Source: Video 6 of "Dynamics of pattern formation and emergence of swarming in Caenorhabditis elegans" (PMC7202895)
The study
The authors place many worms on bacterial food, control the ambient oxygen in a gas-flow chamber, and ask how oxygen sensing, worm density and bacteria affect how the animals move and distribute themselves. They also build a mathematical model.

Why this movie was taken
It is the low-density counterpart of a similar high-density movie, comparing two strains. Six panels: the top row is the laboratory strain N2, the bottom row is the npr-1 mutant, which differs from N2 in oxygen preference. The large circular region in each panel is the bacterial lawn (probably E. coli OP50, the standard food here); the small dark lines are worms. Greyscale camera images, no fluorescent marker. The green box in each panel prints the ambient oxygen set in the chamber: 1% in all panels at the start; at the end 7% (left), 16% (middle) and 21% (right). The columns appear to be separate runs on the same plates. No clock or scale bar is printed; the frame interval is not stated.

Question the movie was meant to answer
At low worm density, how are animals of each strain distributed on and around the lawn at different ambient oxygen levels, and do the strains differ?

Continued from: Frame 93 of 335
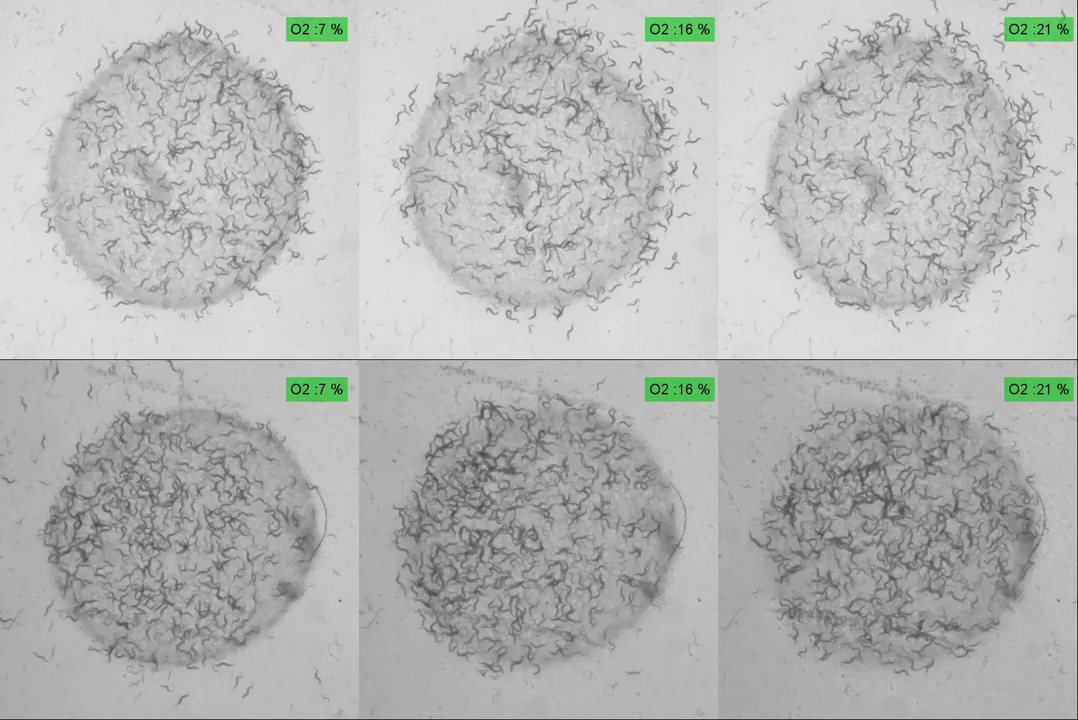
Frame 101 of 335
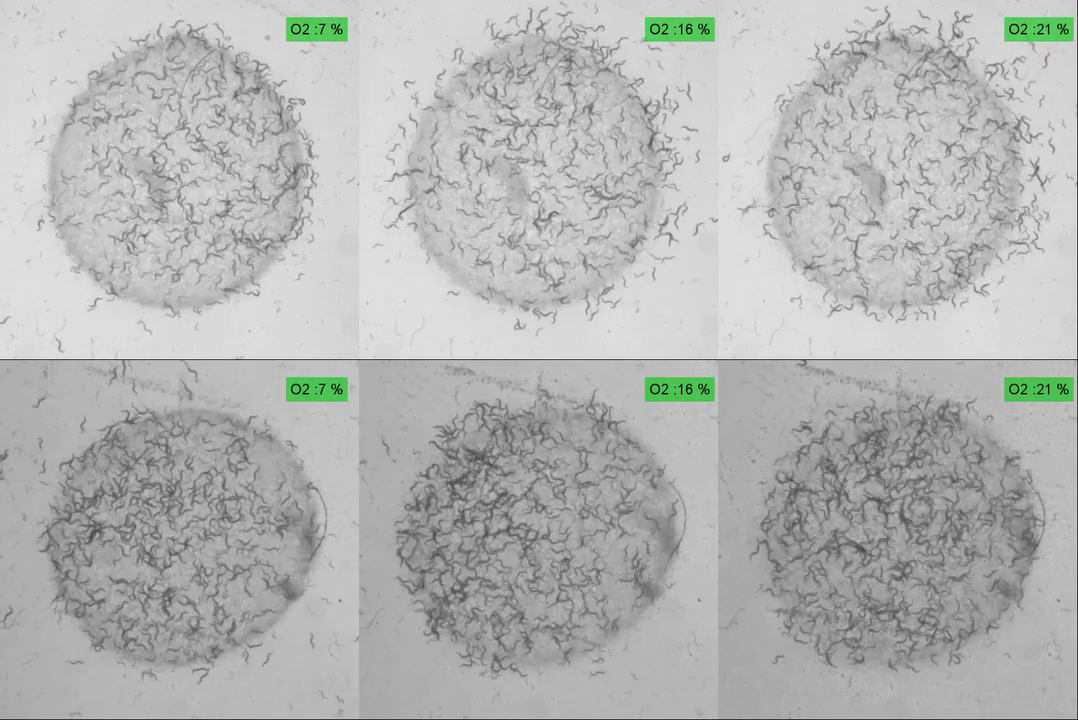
The npr-1 worms have not yet settled into aggregates at the higher oxygen levels. In 21%, the dark knot and thick strands in the lawn's interior come apart and the worms spread across most of the lawn as a mesh of crossing bodies. That fails the persistence test, so the last note's ordering by oxygen dose now looks like encounter noise. Gas exchange and respiration on the lawn may still be holding oxygen at the worms below the printed value. Alternatively, rising oxygen could first speed up crawling, as it does in other work, and scatter worms before they gather. In 16%, the same flank stays crowded, but it was already so at 1%; a loose crowd also remains on that side in 7%.

N2 worms stay mostly separate and keep crossing the rim in all three gases. In 16 and 21%, they leave the dark patch near the lawn's centre, as they also did at 1%, so this is not clearly an oxygen response.

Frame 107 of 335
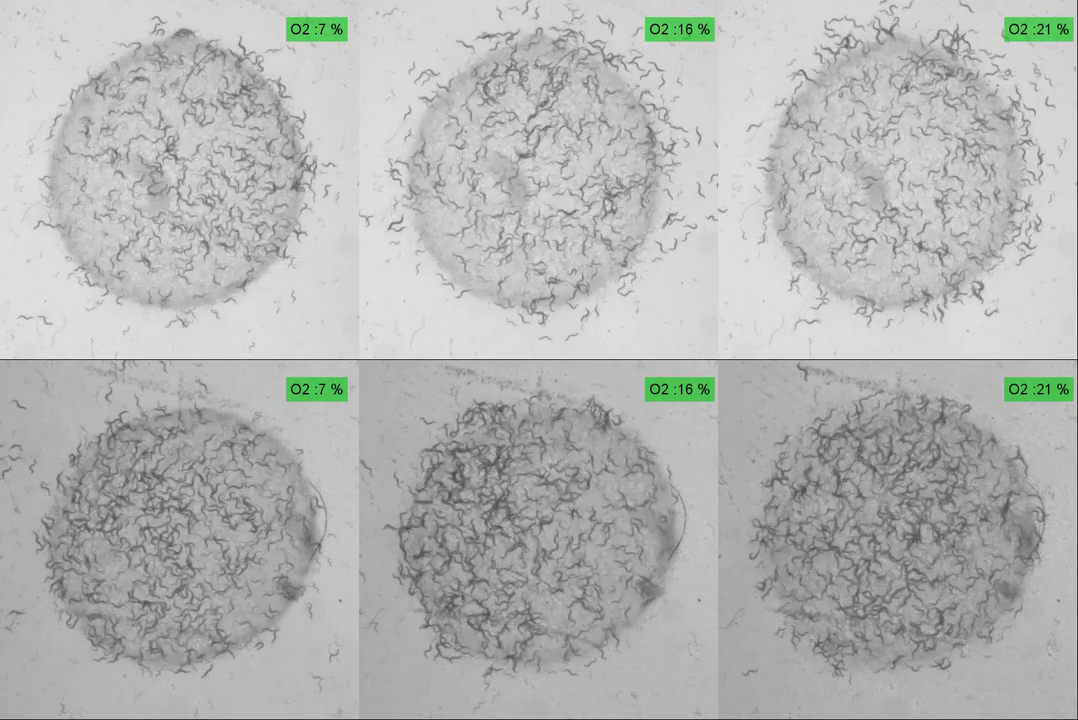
The npr-1 worms are still roaming after the oxygen rise, renewing their pattern as fast as at 1%, so the oxygen reaching them has not yet changed how they crawl. In 7%, the crowd softens into a finer mesh but the same flank remains fuller. In 16%, worms on that flank thicken into strands around small gaps, and this patch stays recognisable over several frames while individual bodies keep rearranging; it could be early aggregation, but it sits where worms were already dense at 1%. In 21%, worms cover nearly the whole lawn, including the flank that was sparse at the start. That evening-out was largely complete before the gas rose, so it reflects mixing under hypoxia rather than a response to 21%, and it shows that the flank is not intrinsically unsuitable.

N2 worms remain mostly separate. In 16 and 21% many lie beyond the rim, while fewer do in 7%; the left run already had fewer rim crossers at 1%, so oxygen need not explain this. In 21%, worms of both strains begin to edge outward. Neither strain forms a continuous border ring.

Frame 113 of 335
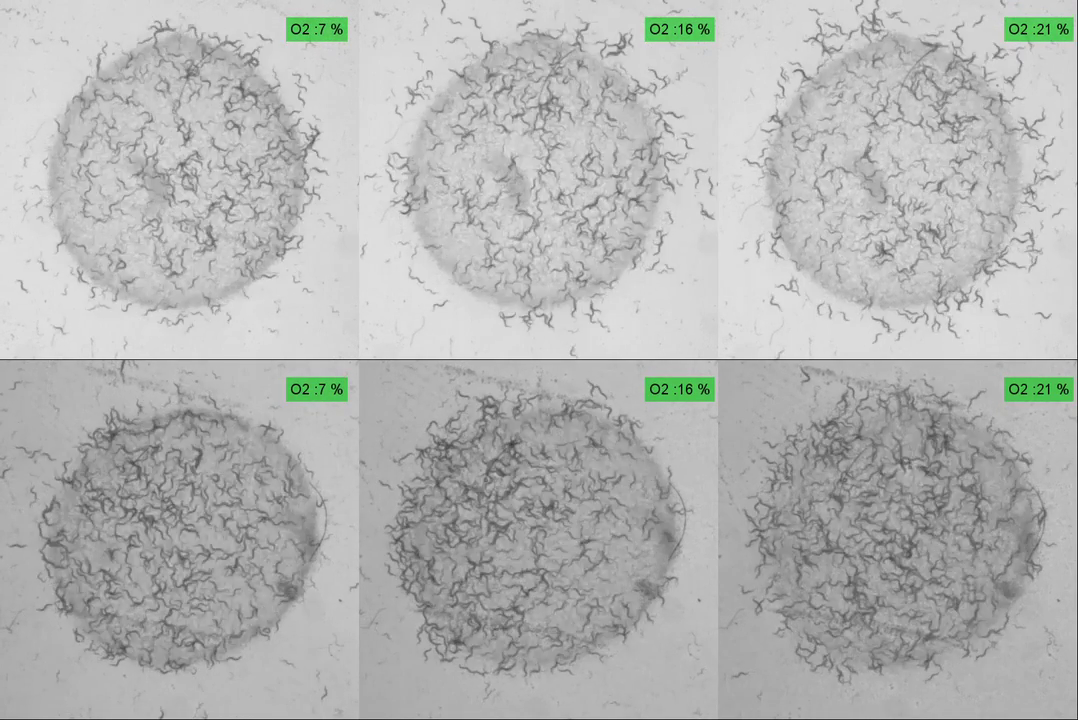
Worms of both strains move outward over the rim while still crawling freely. In npr-1, the share of visible worm area beyond the food rises from about 16 to 23% in 21% oxygen and from 18 to 23% in 16%, with bodies straddling the rim and extending onto bare agar; N2 shifts the same way, from 29 to 33% in 21%. Before the gas change npr-1 had only 8 to 13% outside. Bare agar has no bacterial lawn consuming oxygen, so it probably re-oxygenates first, and worms escaping hypoxia on the lawn would collect there. Avoidance of high oxygen by URX-RMG would predict the opposite, so oxygen around these worms is probably still low. Wandering alone fits less well, because both strains shift.

On food, the npr-1 strands in 16%, which looked like possible early aggregation, loosen into a broader band down that side of the lawn, so that reading is doubtful. In 7%, the even mesh becomes slightly coarser. N2 worms in 21% gather loosely in the interior beyond the dark patch, so contact is not specific to npr-1.

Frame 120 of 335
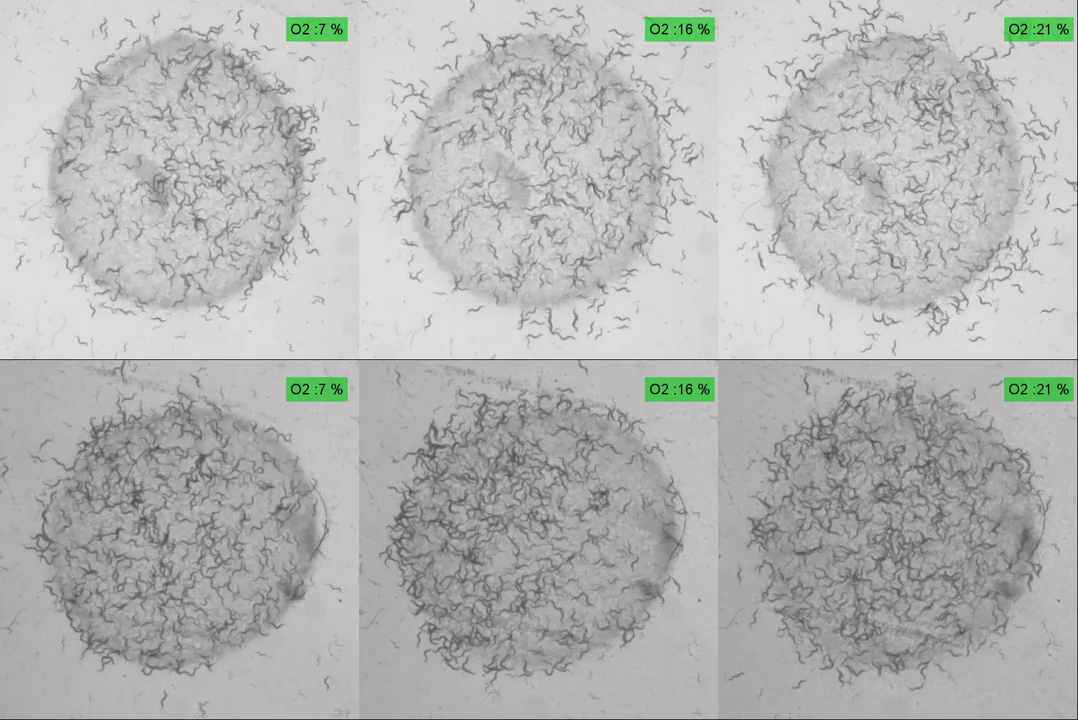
Worms of both strains begin to slow, first where the gas is highest. At 1% the worm pattern was almost wholly renewed every five frames; now part of it persists, most in npr-1 at 16 and 21%, less in N2 at 21%, and hardly at all in N2 at 7%. Oxygen on the lawn is probably climbing out of the hypoxic range, which removes the drive to escape. In the authors' movie of isolated npr-1 worms, animals move fast at 1% and at 21% but slowly at intermediate levels, which supports this. Higher chamber oxygen should bring a respiring lawn to that range sooner.

The outward shift continues. In 7%, N2 animals collect along one stretch of rim as a loose group, half on food and half on bare agar, and more npr-1 worms in 7 and 16% lie beyond the edge. In 21%, the N2 interior group loosens while other loose groups form deeper in the lawn and just outside the far edge. The npr-1 worms remain a mesh, denser on the usual flank in 16% with one small knot on the sparser side. Nothing yet shows lasting aggregation.

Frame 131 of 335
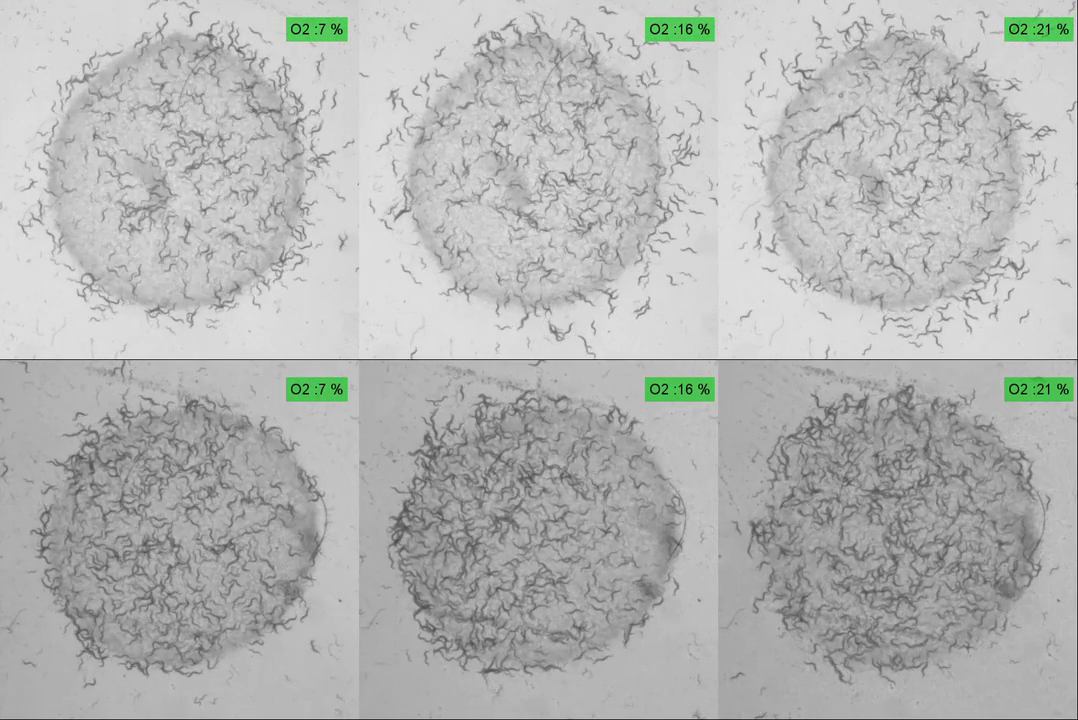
Worms of both strains are settling, and the order depends on oxygen and genotype. Most of the worm pattern now persists over five frames in npr-1 at 16 and 21% and in N2 at 21%; N2 at 16% and npr-1 at 7% are about halfway, and N2 at 7% still mostly roams. Within each gas, npr-1 slows before N2. If stopping marks escape from hypoxia, lawns under richer gas recover sooner; the strain difference could reflect a different oxygen threshold or a difference between the plates. This is the reverse of URX-RMG drive sustaining movement.

The N2 animals at 7%, still mobile, disperse from their rim gathering along the edge and out onto bare agar, so that the share of worm area beyond the food rises from roughly 23 to 32%, matching N2 in the other gases. In 21%, the interior N2 group thins slowly, some N2 line up in an arc inside the rim, and a few collect on the dark patch. The npr-1 worms remain a mesh on food: in 16% the small knot dissolves, and in 21% they still cover the lawn. Settling therefore comes before any lasting clump.

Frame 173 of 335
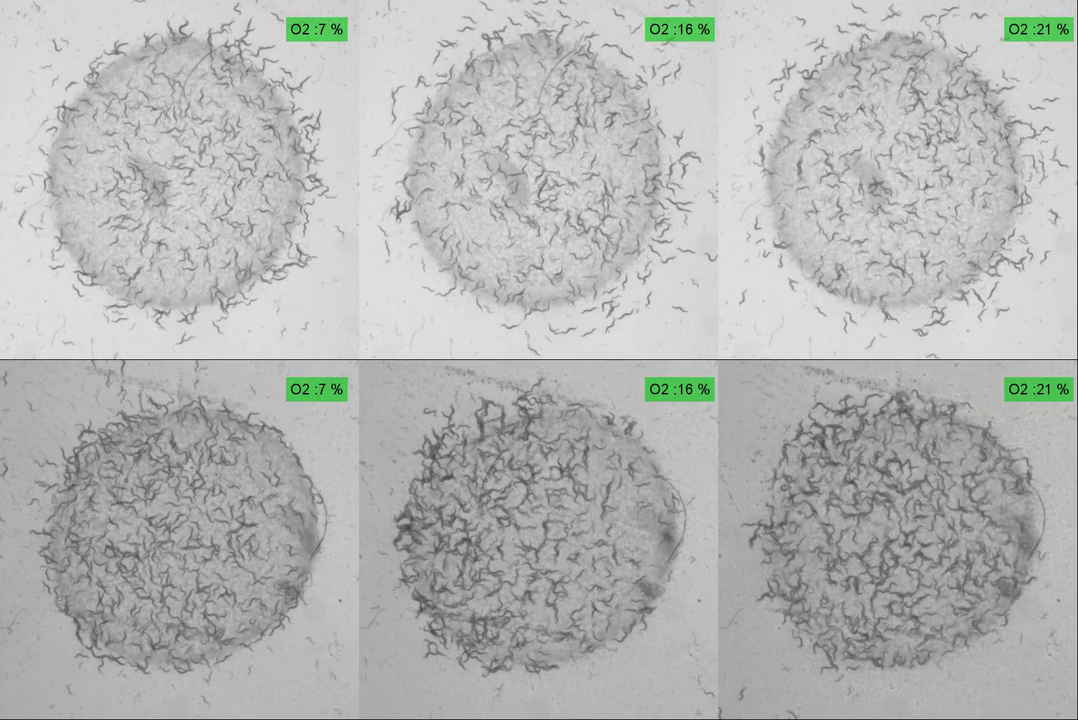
Worms of both strains have now almost stopped travelling, and npr-1 worms begin to associate from that slow state. N2 at 7% is the last to settle, during this interval; by its end most bodies in every panel hold their place from view to view. Oxygen has probably returned to a comfortable range, so the worms dwell and feed, although feeding itself is not resolved.

The slow npr-1 worms keep creeping. In 21%, their mesh coarsens late in the interval into short, thick bundles of touching bodies, and the number of separate worm groups falls by about a third. In 16%, similar strands appear earlier, thickest on the usual flank; 7% keeps a finer mesh. The npr-1 worms also draw back onto food, with the share of worm area beyond the rim falling from about 22 to 15% in 21% and from 24 to 20% in 16%, as avoidance of well-oxygenated bare agar through URX-RMG would predict. Neighbours' respiration or contact may hold them together. N2 settles just as firmly yet stays separate, with about 30% of its area beyond the rim, so slowing alone does not make aggregates at this density.

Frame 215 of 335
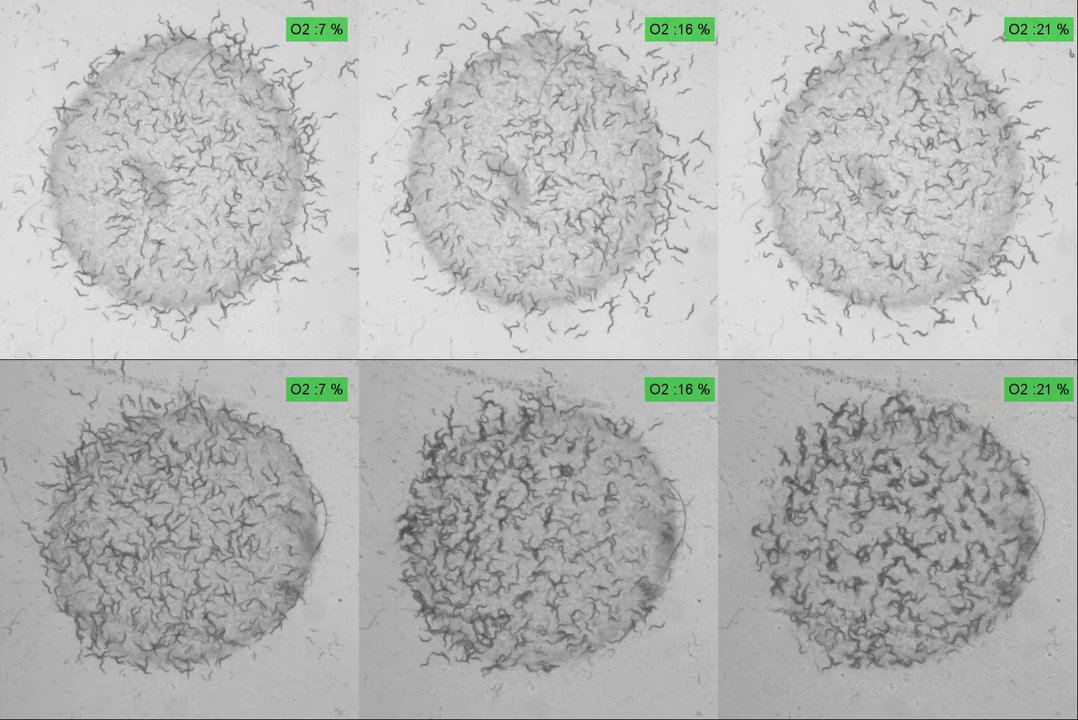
The npr-1 worms are now aggregating in 21% oxygen: the bundles that had just begun forming thicken step by step, and the lawn between them clears. The groups still change shape between views, so worms probably keep leaving and joining while the pattern as a whole persists. The bundles arise all over the lawn rather than at one site, as expected if each worm's URX-RMG response makes it slow or turn back where neighbours have locally lowered oxygen, retaining more oxygen consumers there. Direct contact cues could contribute; oxygen inside the bundles is not measured.

In 16%, strands thicken mainly on the already crowded flank and one compact knot lasts for several views, while 7% keeps a fine mesh. The dose ordering dismissed after the gas switch therefore now looks real, although uneven starting density complicates 16%.

N2 worms remain mostly separate in all three gases. In 21%, some line up in a loose arc inside the rim, perhaps along a food feature, without forming bundles.

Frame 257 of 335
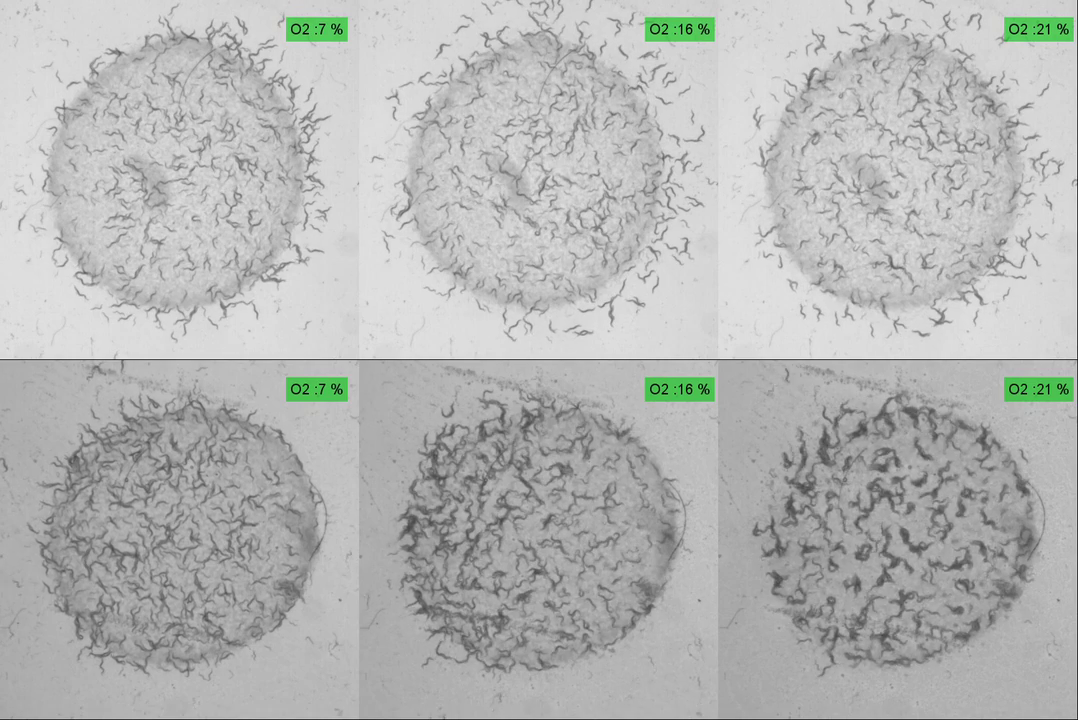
The npr-1 worms in 21% oxygen are condensing from connected bundles into many short, compact clumps. Threads linking neighbouring bundles thin and the food between clears, while several clumps stay recognisable over successive views as worms rearrange within them. They also continue to leave the bare agar: only about 9% of the worm area now lies beyond the rim, against about 22% when they settled. Both changes would result if worms stay where oxygen is slightly lower. Diffusion estimates from other work argue against steep oxygen drops inside aggregates, but a shallow gradient could suffice, together with reversals at cluster edges and slowing among neighbours (PMC6522220). Clumps form across the whole lawn and remain small rather than merging into one.

In 16%, condensation is weaker: strands persist on the crowded flank, and the compact knot on the sparser side loosens slightly but keeps its place, so it is a lasting group. The 7% worms keep a fine mesh with little change, which strengthens the dose ordering.

N2 worms stay mostly separate in every gas. In 21%, their arc thins but is not wholly gone, and a few collect at the dark patch.

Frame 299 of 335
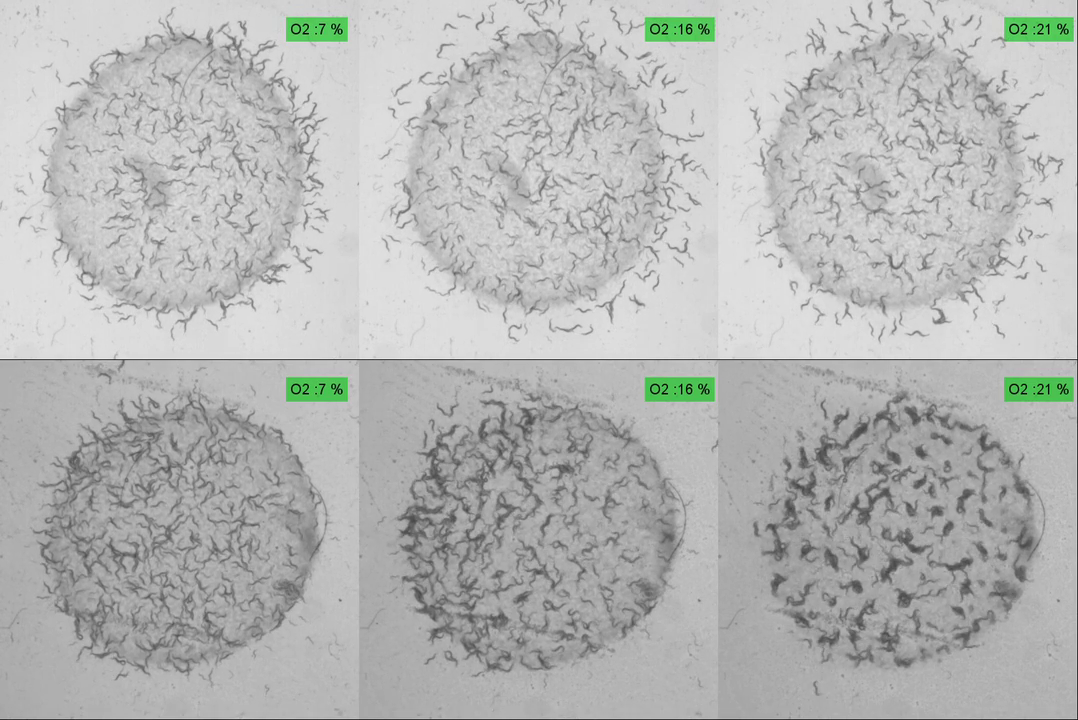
The npr-1 worms in 21% oxygen have moved from forming clumps to consolidating them: fewer lone worms remain between the groups, and food shows through as wider gaps. Neighbouring clumps sometimes join into short chains that bend or break, so worms still exchange while the spaced pattern lasts. The lack of one large aggregate fits local feedback: crowding slows worms and lowers oxygen, but diffusion from the air probably limits how far that depletion reaches. Contact cues could also set this spacing. Fewer bodies overhang the rim on the left, as if edge animals have joined clumps on food.

In 16%, the strands thicken further on the crowded flank, and worms across the sparser half draw into short, loose bundles. The response there is therefore not confined to the initially dense side, which strengthens the dose ordering. The 7% mesh barely changes.

N2 worms remain mostly separate; a small knot beyond the rim in 21% lasts through the interval, so lasting contact is rare in N2, not absent.

